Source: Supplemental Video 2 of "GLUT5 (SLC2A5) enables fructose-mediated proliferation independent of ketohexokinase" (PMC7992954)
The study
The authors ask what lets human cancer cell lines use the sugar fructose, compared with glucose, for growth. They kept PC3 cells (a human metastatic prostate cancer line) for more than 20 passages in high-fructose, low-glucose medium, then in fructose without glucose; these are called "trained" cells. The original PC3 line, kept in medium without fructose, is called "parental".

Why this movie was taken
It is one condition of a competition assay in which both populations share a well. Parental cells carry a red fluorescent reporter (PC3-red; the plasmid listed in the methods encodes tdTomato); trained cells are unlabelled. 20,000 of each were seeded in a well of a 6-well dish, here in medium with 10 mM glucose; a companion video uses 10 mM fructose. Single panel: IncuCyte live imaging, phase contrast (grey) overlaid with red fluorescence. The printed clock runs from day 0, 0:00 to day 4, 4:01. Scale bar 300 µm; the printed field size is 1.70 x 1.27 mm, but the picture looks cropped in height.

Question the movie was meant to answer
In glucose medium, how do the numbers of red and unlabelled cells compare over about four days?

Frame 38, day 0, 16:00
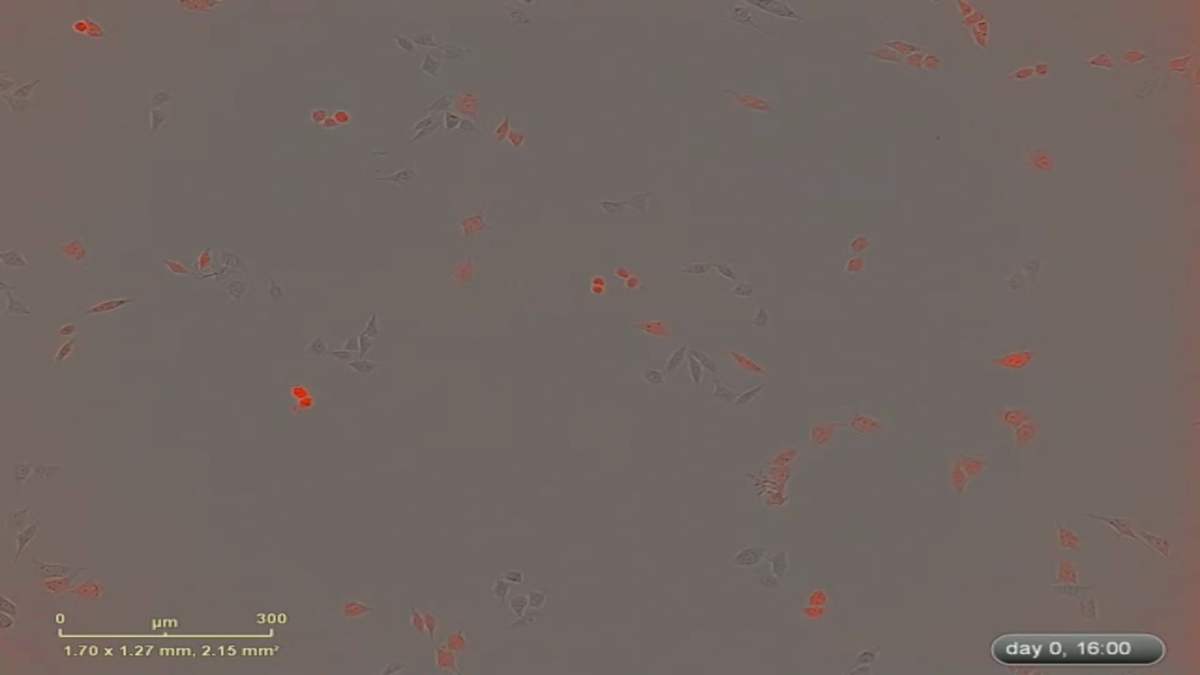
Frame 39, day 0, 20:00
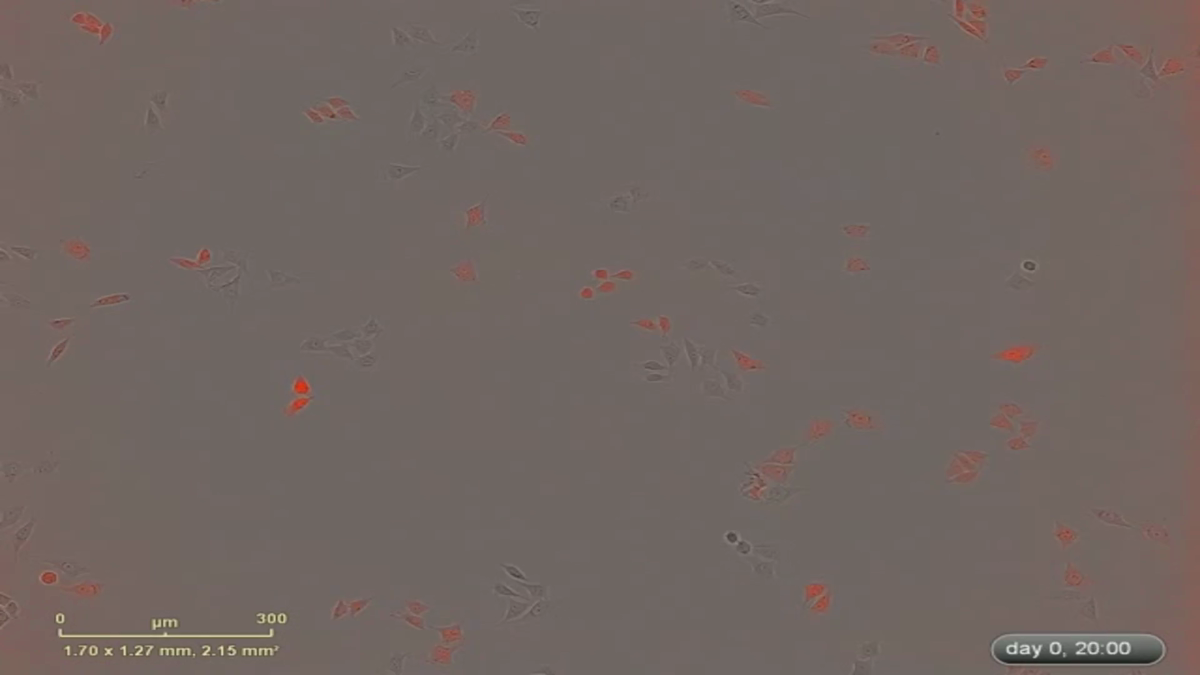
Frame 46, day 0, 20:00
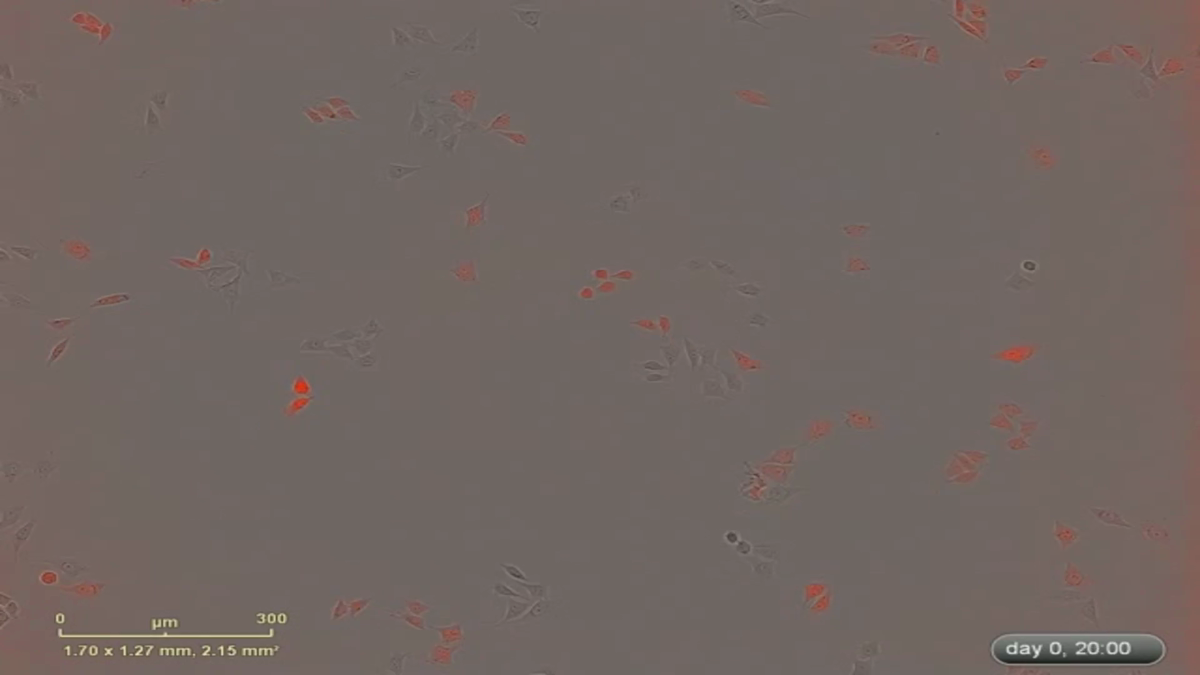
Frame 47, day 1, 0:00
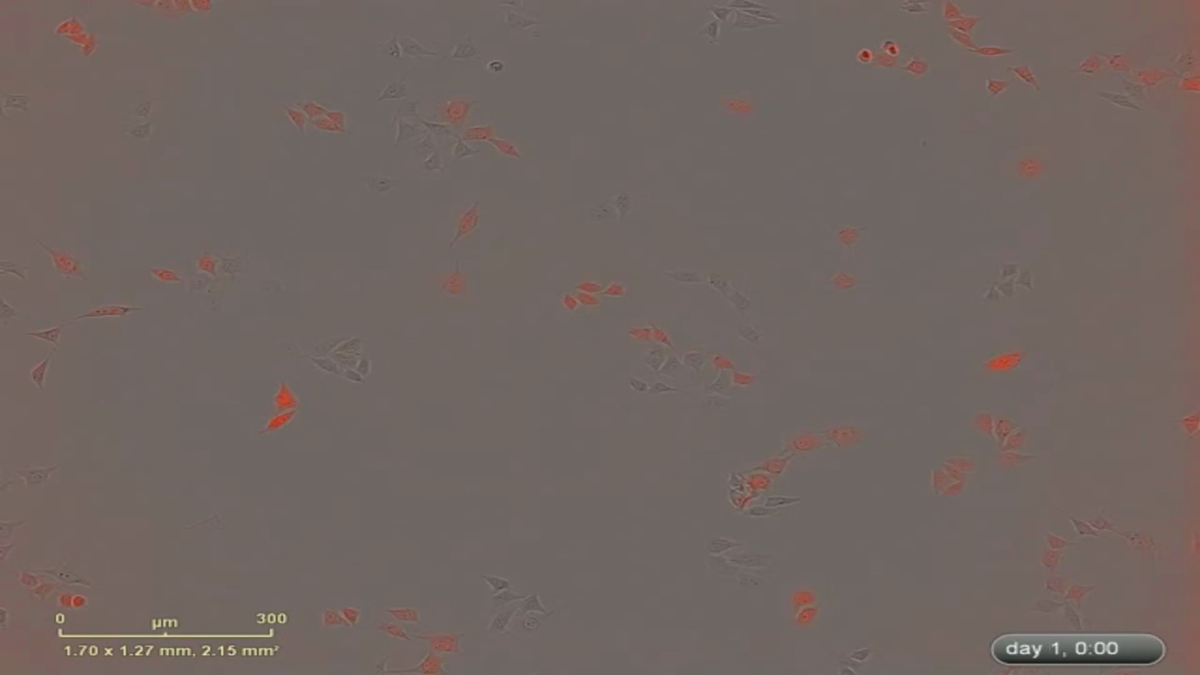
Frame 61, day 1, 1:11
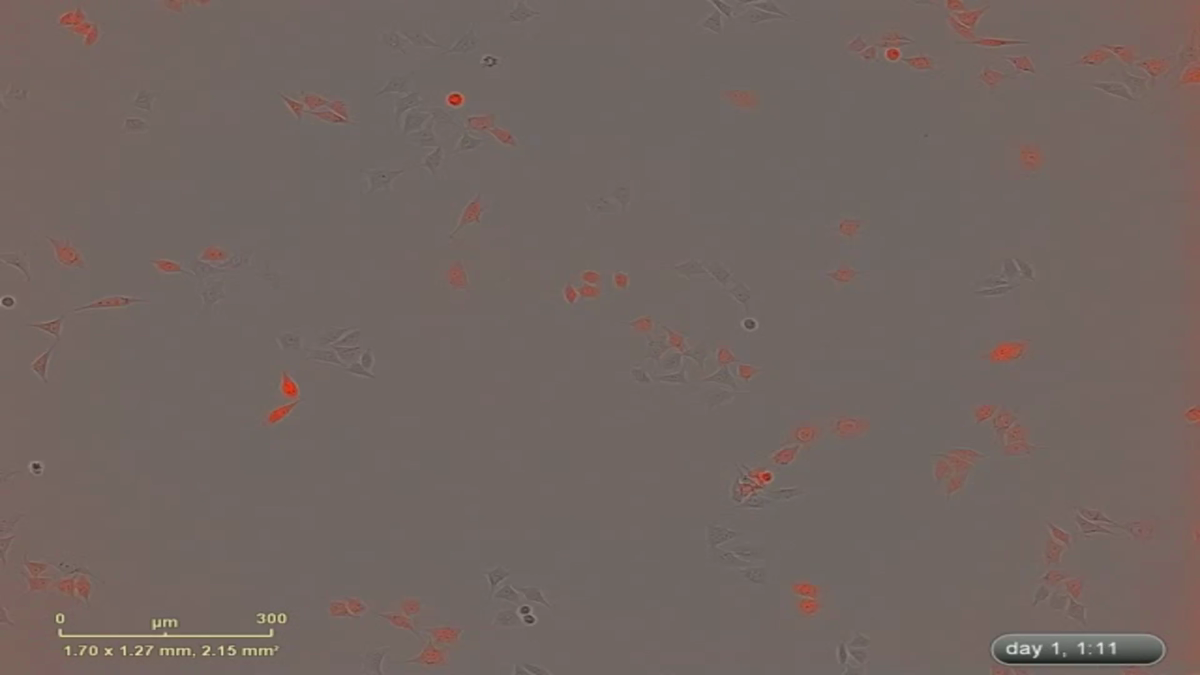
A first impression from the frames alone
One parental family shows bursts of mitosis about 16 h apart for five rounds. Seen: rounded cells or tight doublets cluster in this family at day 0 16:00, day 1 8:01, day 2 0:00-1:11, day 2 16:00 and day 3 8:01, with mostly flat cells between. The family was not fully synchronous: one round cell is also visible at day 1 12:00, and more on day 3 12:00. Known: related cells often have similar cycle lengths, but synchrony normally decays over generations. Inference: this clone may have a short cycle, near 16 h, with little variation. That is shorter than the roughly one-day net doubling tallied over the first 28 h for the whole field. Most scans are 4 h apart, so the period is coarse.

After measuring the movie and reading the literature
Related cancer cells divide in step every ~16 hours
Descendants of one pair of prostate cancer cells divide in loosely shared waves about 16 hours apart, and so do their neighbours: nearby mitoses in this well tend to fall at the same time or about 16 hours apart, as expected when relatives start together and have similar cycle lengths.

What could not be tested comes first. Deciding whether relatives share timing beyond chance needs the cycle length of every cell and sister and cousin correlations. Scans every 4 h without nuclear labels do not allow it. The only other movie, in fructose, cannot test it in parental cells, because they hardly divide there. The cause below is inferred.

The waves themselves are seen. Sisters start their cycles together, and if cycle length varies little their descendants divide in waves that blur slowly. The central pair is two cells until 12 h, four at 16 h, still four at 28 h, eight at 40-44 h and about fifteen at 52 h. After that a second red family merges in, so the last two rounds belong to a mixed island: 28 flat cells at 56 and 60 h, mitoses at 64-68 h, none by eye among about 55 cells at 72-76 h, mitoses at 80-84 h. Thirty automatic detections give a period near 16.5 h whatever growth rate is assumed.

This family is not special. In ten of ten red groups looked at, rounds are roughly 14-20 h apart, although only about four share its phase. Outside the island, 229 red detections show the same: neighbours' mitoses coincide 1.7 times as often as chance, fall 6-10 h apart 0.45 times as often, and 14-18 h apart 1.9 times as often. Unlabelled cells show a weaker version, which replaces my earlier reading that they show none. Unlabelled cells in fructose show at most a trace.

Against a tidy picture: six of fifteen red tiles show no significant waves, one bottom group divides between waves at 60 h, one upper-left group is slower, and red cells outside the island are not significantly periodic when pooled (p=0.14).

The first reader's 'little variation' fares better than I first allowed. A simulation with independent cycle lengths matches the island in about 53-63% of runs at 8% variation, 9-13% at 12% and 2-3% at 16%. The island was chosen for being striking, so this favours a small spread without proving it. Colon cancer cells with about 16 h cycles and 2 h spread are already published, with correlated sisters and cousins (PMC6299096).

The source paper uses the movie for red proportions only (Fig. 2F; Fig. 1; text); supplementary figures were unavailable. What remains is a clear, ordinary example of lineage synchrony in PC3 cells.

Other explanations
A special short-cycle clone (about 4%). For: red area doubled in 23-28 h, slower than 16 h (rough, intensity-dependent). Against: similar spacing in 10 of 10 groups and in red cells outside the island. That slow or late starters explain the slower field growth (H first divides 28-36 h, F 28-37 h) is inference.

Shared starting phase across the well from plating or medium change (about 20% as a contributor). For: 4 of 10 groups share phase. Against: red outside the island, pooled, is not significantly periodic (p=0.14), and shuffling keeps the overall time course yet near pairs still cluster.

Sampling artefact: 16 h equals four scans (about 3% as whole cause). Period is good to about 2 h at best. Mitosis lasts about 1 h in PC3 (one 60 min example, PMC8718804), so many are missed. But cell counts step 2-4-8-15, and 8 h and 12 h lags are not enriched.

Local signalling or inherited cycle factors beyond independent lengths (about 8%): not excluded. Circadian gating (about 2%): no 24 h signal; 22-30 h lags are depleted.

Death mimicking mitosis (<2%) in A, where round cells are followed by more cells; in the automatic counts dead round cells are not excluded.

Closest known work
Nearest, opened: PMC6299096 (passages). HCT116 colon cancer cells, about 16 h intermitotic time, about 2 h SD, sister correlation 0.73, cousin 0.34. Same: related cancer cells share division timing, same cycle length. Differs: other line, tracked lineages, real correlations.

PMC7018508, opened (passages): neuroblastoma trees, correlations up to second cousins, 6-min frames. Same principle; differs in line and depth.

PMC13624361, opened (passages): MDA-MB-468 pedigrees, suggested synchronisation and delayed first division; exploratory.

PMC8703172, opened (passages): same PC3 line; sisters can differ by hours in entering quiescence. Does not describe waves and leans the other way.

PMC8718804, opened (passages): PC3 mitosis about 60 min in an example.

PMC12271079, PMC9822260: abstract openings only.

Left as new: only that PC3-red groups in one field show it over about five rounds.

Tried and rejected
Ring-template detector: picked bright flat cells, missed doublets; replaced by a dark-core detector checked by eye on three frames, which misses some cells and can label dim red ones dark. Red area and bright-blob counts: area rises at mitosis, blob count failed. Overlapping discs (61% at p<0.05) and tiles (9 of 15) replaced by the pair test.

Withdrawn: my earlier statement that unlabelled cells show no waves. Pooled they do not (p=0.67) and 0 of 3 tiles were significant, but the pair test finds a weaker version: 184 detections, 737 near pairs; same-scan 1.44 times, 6-10 h 0.76 times, 14-18 h 1.39 times chance (p about 0.0005, 0.005, 0.0005). Some may be mislabelled dim red cells. Searches found no usable published PC3 intermitotic time.

